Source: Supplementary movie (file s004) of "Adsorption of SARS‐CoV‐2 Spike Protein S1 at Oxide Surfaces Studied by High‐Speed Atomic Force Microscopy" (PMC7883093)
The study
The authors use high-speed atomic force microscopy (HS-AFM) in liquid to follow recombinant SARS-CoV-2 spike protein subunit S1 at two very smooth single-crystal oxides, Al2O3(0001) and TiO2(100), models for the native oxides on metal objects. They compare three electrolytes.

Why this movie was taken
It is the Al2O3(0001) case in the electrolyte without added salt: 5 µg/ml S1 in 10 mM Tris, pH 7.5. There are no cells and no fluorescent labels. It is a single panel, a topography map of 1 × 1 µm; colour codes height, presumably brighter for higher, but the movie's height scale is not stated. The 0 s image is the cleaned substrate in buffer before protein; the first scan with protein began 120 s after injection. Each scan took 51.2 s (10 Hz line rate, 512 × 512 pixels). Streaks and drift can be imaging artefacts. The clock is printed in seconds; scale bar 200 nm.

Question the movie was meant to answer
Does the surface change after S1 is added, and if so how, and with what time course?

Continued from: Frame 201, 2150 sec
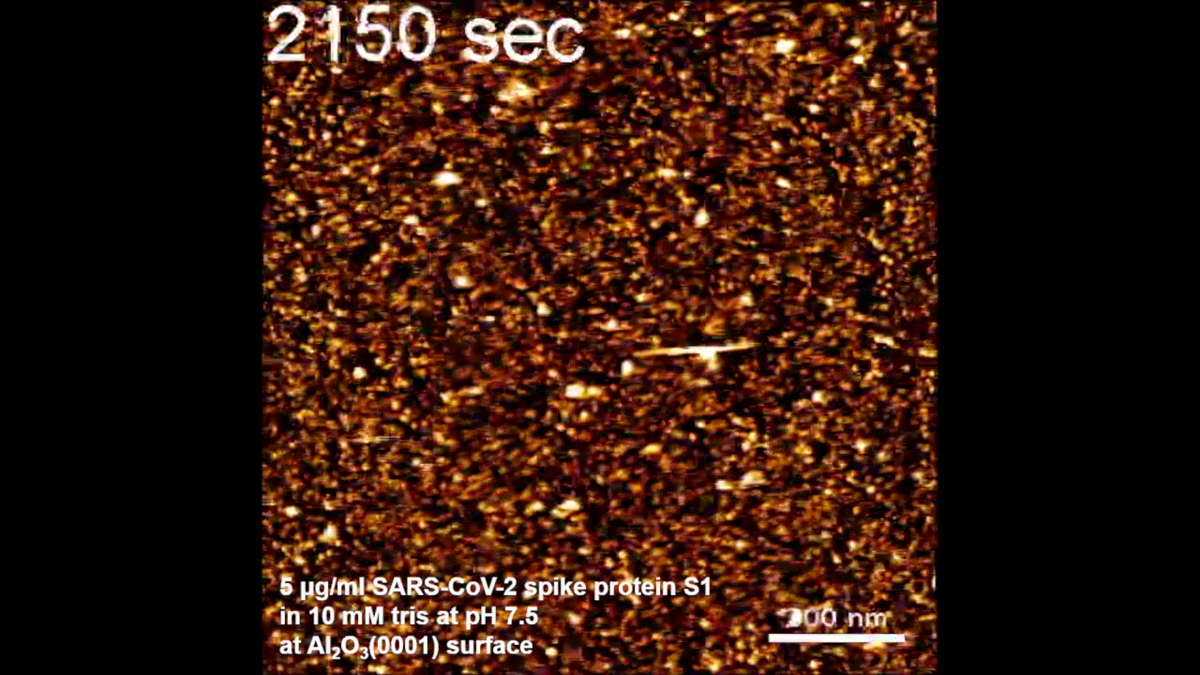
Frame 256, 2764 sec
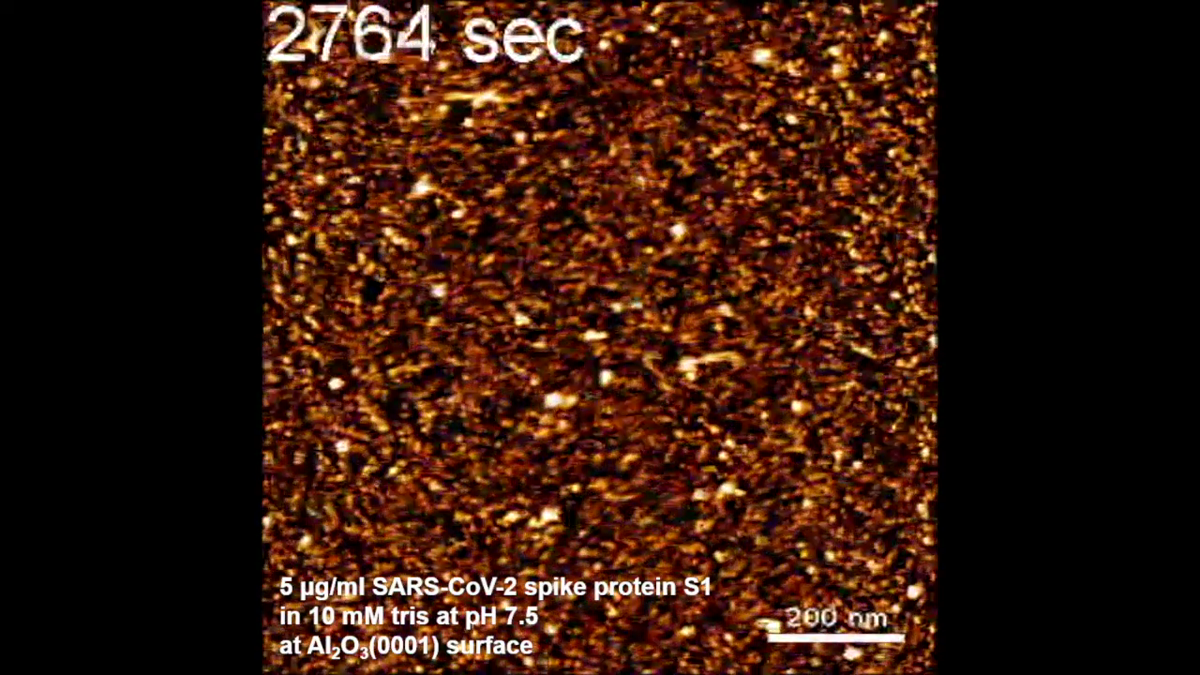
The S1 layer stays at its steady level for another 600 s, with no net gain in molecules and small dark gaps still between them. The slanted smearing at 2764 s is absent at 2662 s, so it does not show spreading or unfolding.

The elongated aggregate has lost or rearranged protein. The arm drawn out since about 1228 s is still there at 2611 s but gone by 2662 s; the tip probably tore it off or folded it back. What remains by 2713 s closely matches the head and single tilted arm seen at this site before 1177 s, so the added material may have left while the original aggregate stayed bound. At 2764 s this original arm is about 80 nm long and curves across several scan lines, which supports real, flexible material rather than tracking loss alone.

The loose patch near the scan start becomes a thin streak by 2560 s, consistent with weakly held protein being dragged. Elsewhere, an aggregate that was compact until about 1,900 s, then smeared or streaked at 2048-2150 s, is compact again at the same site from 2252 s, so it was temporarily loosened or poorly tracked and not lost. Most tall clusters keep their spacing over about 40 nm of shared drift.

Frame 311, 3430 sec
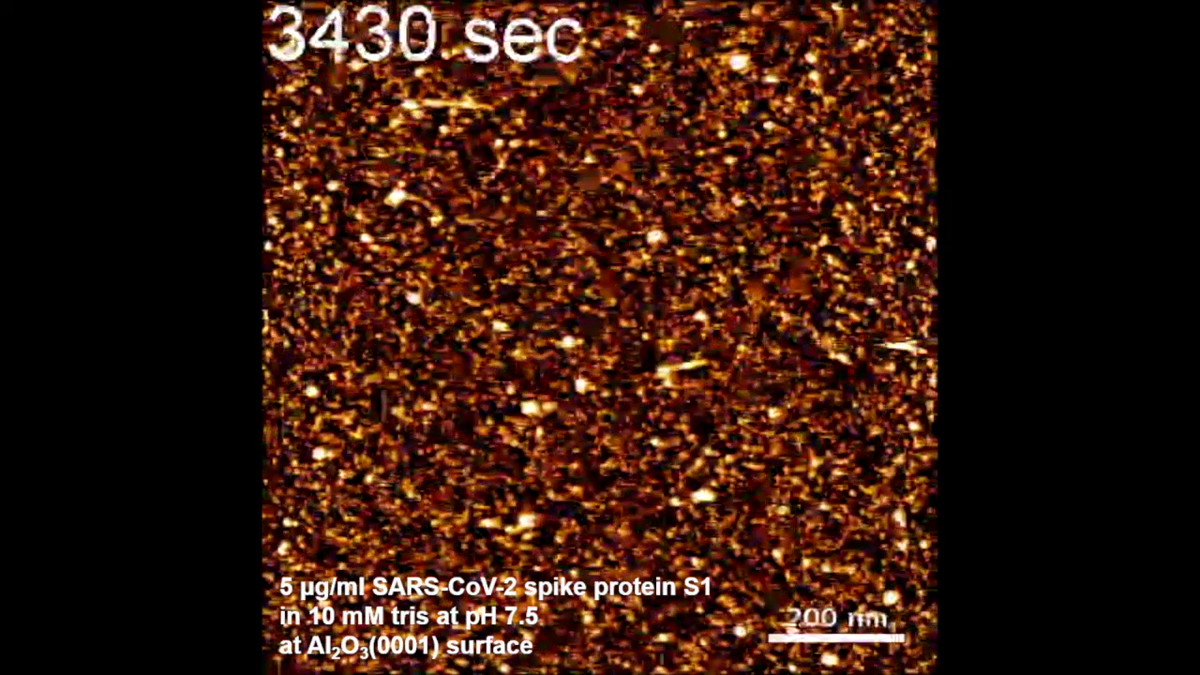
The S1 layer holds its steady level for another 670 s, so nearly an hour of imaging has brought no second wave of uptake. Molecular crowding stays within scan-to-scan variation, and the slanted smearing seen at 2764 s has gone. Most tall clusters keep their spacing over about 35 nm of shared drift and so remain firmly anchored.

The elongated aggregate keeps its remaining arm in every scan, still roughly 70 nm long, and the arm lost earlier does not return. The remaining arm changes from curved to nearly straight, probably because flexible S1 material is realigned by the tip. A dark gap about 20-40 nm across lies beside its head at 3328 and 3430 s; molecules may have been swept away there, although tip overshoot near a tall object could look similar.

The loose patch near the scan start keeps switching between separate pieces and a streak about 120 nm long. It stays attached while its protein is repeatedly rearranged or dragged.

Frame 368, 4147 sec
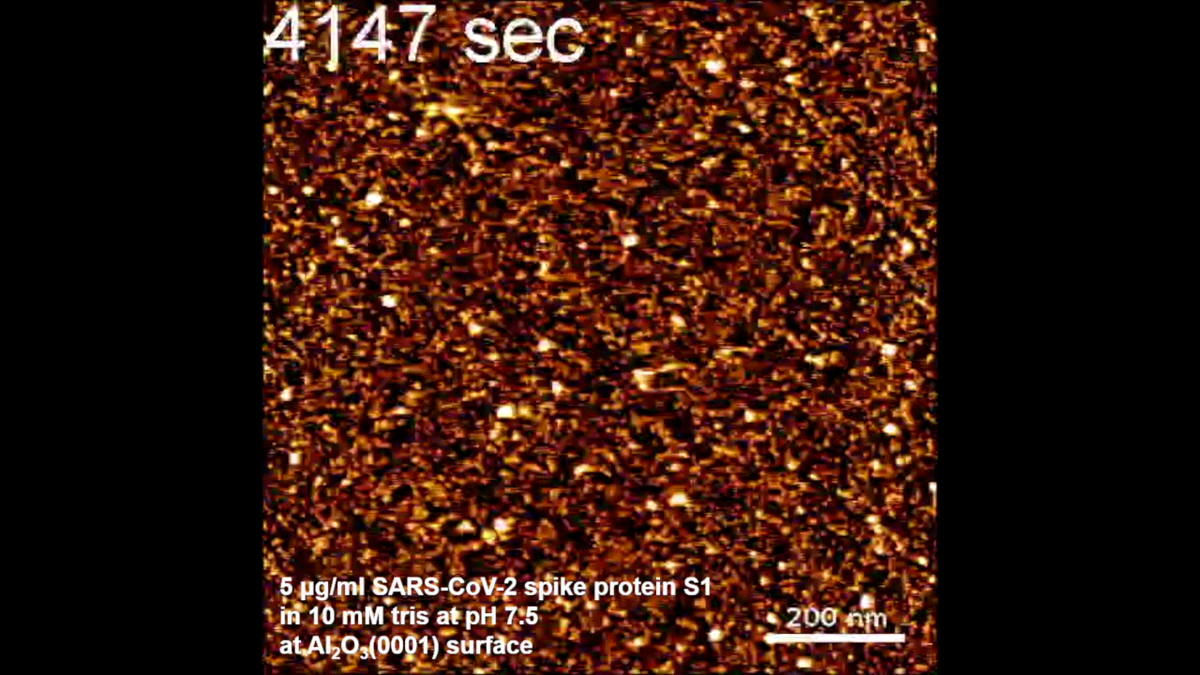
The S1 layer holds its steady level past 4,100 s. Molecules look more smeared in some scans and sharper in others, so there is no evidence of net uptake, loss or spreading. Most tall clusters keep their spacing over about 35 nm of shared drift.

The elongated aggregate keeps its arm through 3993 s, but at 4147 s this looks fainter and bent, and a second thin strand trails beside it. Flexible S1 material has probably been splayed by the tip, though one scan cannot exclude a tracking trace. The dark gap beside its head no longer stands out, which weakens my suggestion of swept-away molecules.

The loose patch near the scan start shortens from about 120 to 60 nm by 3788 s, then broadens into a frayed patch by 4147 s, consistent with continued rearrangement. About 140 nm from a tall paired cluster, a small elongated one appears by 3788 s and persists. It may be newly attached S1 or a local regrouping of bound molecules.

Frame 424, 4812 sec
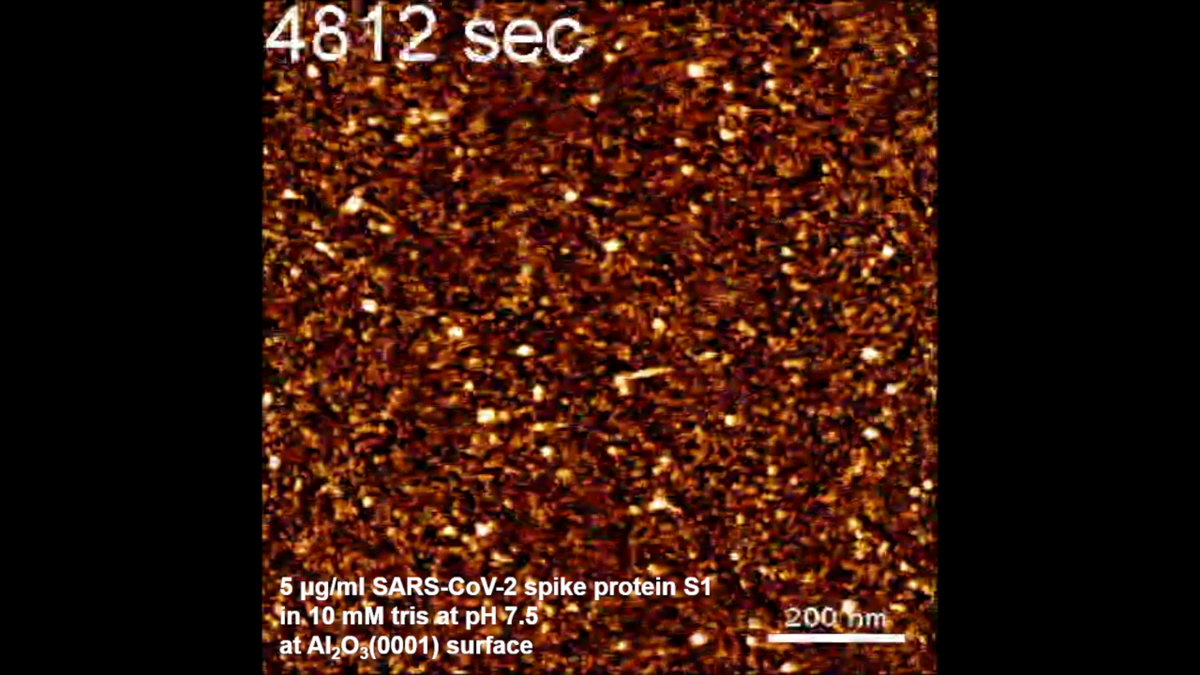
The S1 layer remains at its steady level past 4,800 s, with crowding and smearing still within scan-to-scan variation. Most tall clusters hold their spacing over about 30 nm of shared drift, so they stay firmly anchored.

The elongated aggregate regains a single arm: the second strand is still traced at 4198-4249 s but absent at 4352 s, from when a nearly straight arm about 70-80 nm long persists. The 4198-4301 s images share fine texture with 4147 s, probably carried over by video compression, so the strand may have gone any time before 4352 s. S1 material splayed at 4147 s may have realigned or detached, but the strand could also have been a tracking trace.

Aggregates still turn over slowly. About 100 nm from the tall paired cluster, a small compact one is evident by 4556 s and stays to 4812 s, while the elongated cluster about 50 nm from it becomes less distinct. Bound S1 may have regrouped locally, though fresh attachment is possible. The loose patch near the scan start breaks into low, fainter pieces by 4812 s, consistent with continued rearrangement or some loss of protein.

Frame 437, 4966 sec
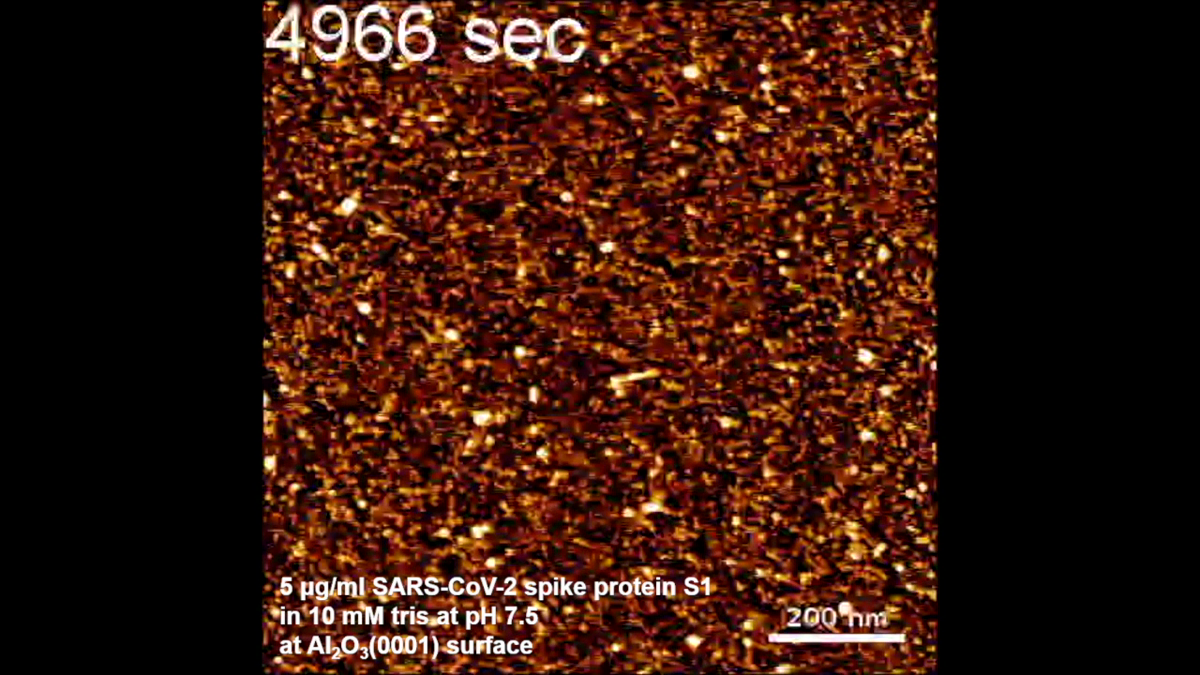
The S1 layer remains at its steady level, with no visible net uptake or loss and dark gaps still between molecules. Most tall clusters keep their spacing over a few nanometres of shared drift, so these aggregates stay anchored. The 4864 and 4915 s images repeat even the finest texture of 4812 s, probably carried over by video compression, so only 4966 s is a reliable new look.

That new look still shows many immobile molecules: about half of the small particles lie at their 4762 s sites, and about a third at their 2099 s sites, against roughly one in seven by chance. Part of the layer has therefore stayed put for tens of minutes, while the rest has moved, been replaced or been imaged too unevenly to match.

The elongated aggregate keeps its single straight arm, still about 70 nm long, which supports attached material rather than a passing trace. About 90 nm from its head, across the scan lines, a compact cluster at 4812 s is only a ragged, fainter patch at 4966 s. It may have been broken up or partly removed by the tip, but one scan cannot exclude poor tracking. The loose patch near the scan start is now reduced to small pieces, consistent with continued rearrangement or protein loss.

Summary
Free S1 molecules diffuse to the bare alumina, stick at many scattered sites and form a dense, disordered layer of mostly single molecules with some taller clusters. The oxide was nearly bare before protein (0 s) but already carried about 1,700 particles per square micrometre in the first protein scan (51 s), so most uptake occurred within minutes of injection and largely before imaging. A slow phase followed: density rose by about a fifth between 256 and 870 s, in the same patch of oxide, then stayed near 2,200 per square micrometre to 4966 s. Filled sites, repulsion between weakly screened molecules, depleted supply or balanced exchange could each explain the halt.

Much of the layer is immobile. About half of the small particles are re-found at the same sites in the next scan, and about a third after 48 minutes, against 12-15% by chance. Some tall clusters held from 102-153 s to the end or nearly so. Others changed: one left its site between 1075 and 1177 s as a neighbouring aggregate enlarged, an elongated aggregate contracted from about 95 to 30 nm between 768 and 1587 s, and another lost an added arm between 2611 and 2662 s. The tip probably caused much of this rearrangement.

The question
Yes, the surface changes: S1 adsorbs quickly, fills in slowly, and stays. The movie answers most of this. The 0 and 51 s frames show adsorption, 256, 460, 666 and 870 s the slow filling, and 1280, 3430 and 4966 s the persistent layer. The true initial rate is missing, since scanning began 120 s after injection and the clock seems to omit that delay. How many molecules truly exchange, and whether they unfold, remains unresolved.

Charge probably matters. In the study's movies with added salt, the same oxide carried about 560 (15 mM NaCl with 30 mM KCl) and 200 (165 mM NaCl) particles per square micrometre at 51 s. Calculations put the isoelectric point of S1 near pH 8.7 [PMC10460073], and sapphire of this orientation has one near pH 4 [PMC4084798], so at pH 7.5 a positive protein should meet a negative surface. Salt would screen that attraction, though each condition is a single movie here.

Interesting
1. One aggregate, a compact head with a bendable arm about 60-80 nm long, kept its place from 460 to 4966 s, through the merger and the loss of extra material. The arm is much longer than one folded S1. It could be chained or partly unfolded S1, or a contaminant. I am confident it is attached material, but unsure of its identity. Anti-S1 labelling, lower force and a rotated scan direction would test this.

2. Clusters differed in anchoring: of those tall at 460 s and still in view, fewer than half were at their sites at the end, while others moved or vanished. They may have different contact areas, orientations or surface sites. I am confident of the difference, less so of the cause. Varying tip force and imaging a previously unscanned area would separate tip effects from spontaneous release.

3. The layer grew more crowded up to about 870 s while single particles kept the same apparent width, about 13 by 10 nm, which argues against a changed tip or broad spreading. The contrast between molecules and gaps fell by about 40% over the movie, even after density levelled off. Gaps too narrow for the tip, flattening of S1 or the unknown display scaling could explain that. I am fairly confident of the late filling and unsure about the contrast. Raw height data, plus quartz-crystal microbalance or ellipsometry for adsorbed mass, would distinguish these; a protein-free rinse would test reversibility.

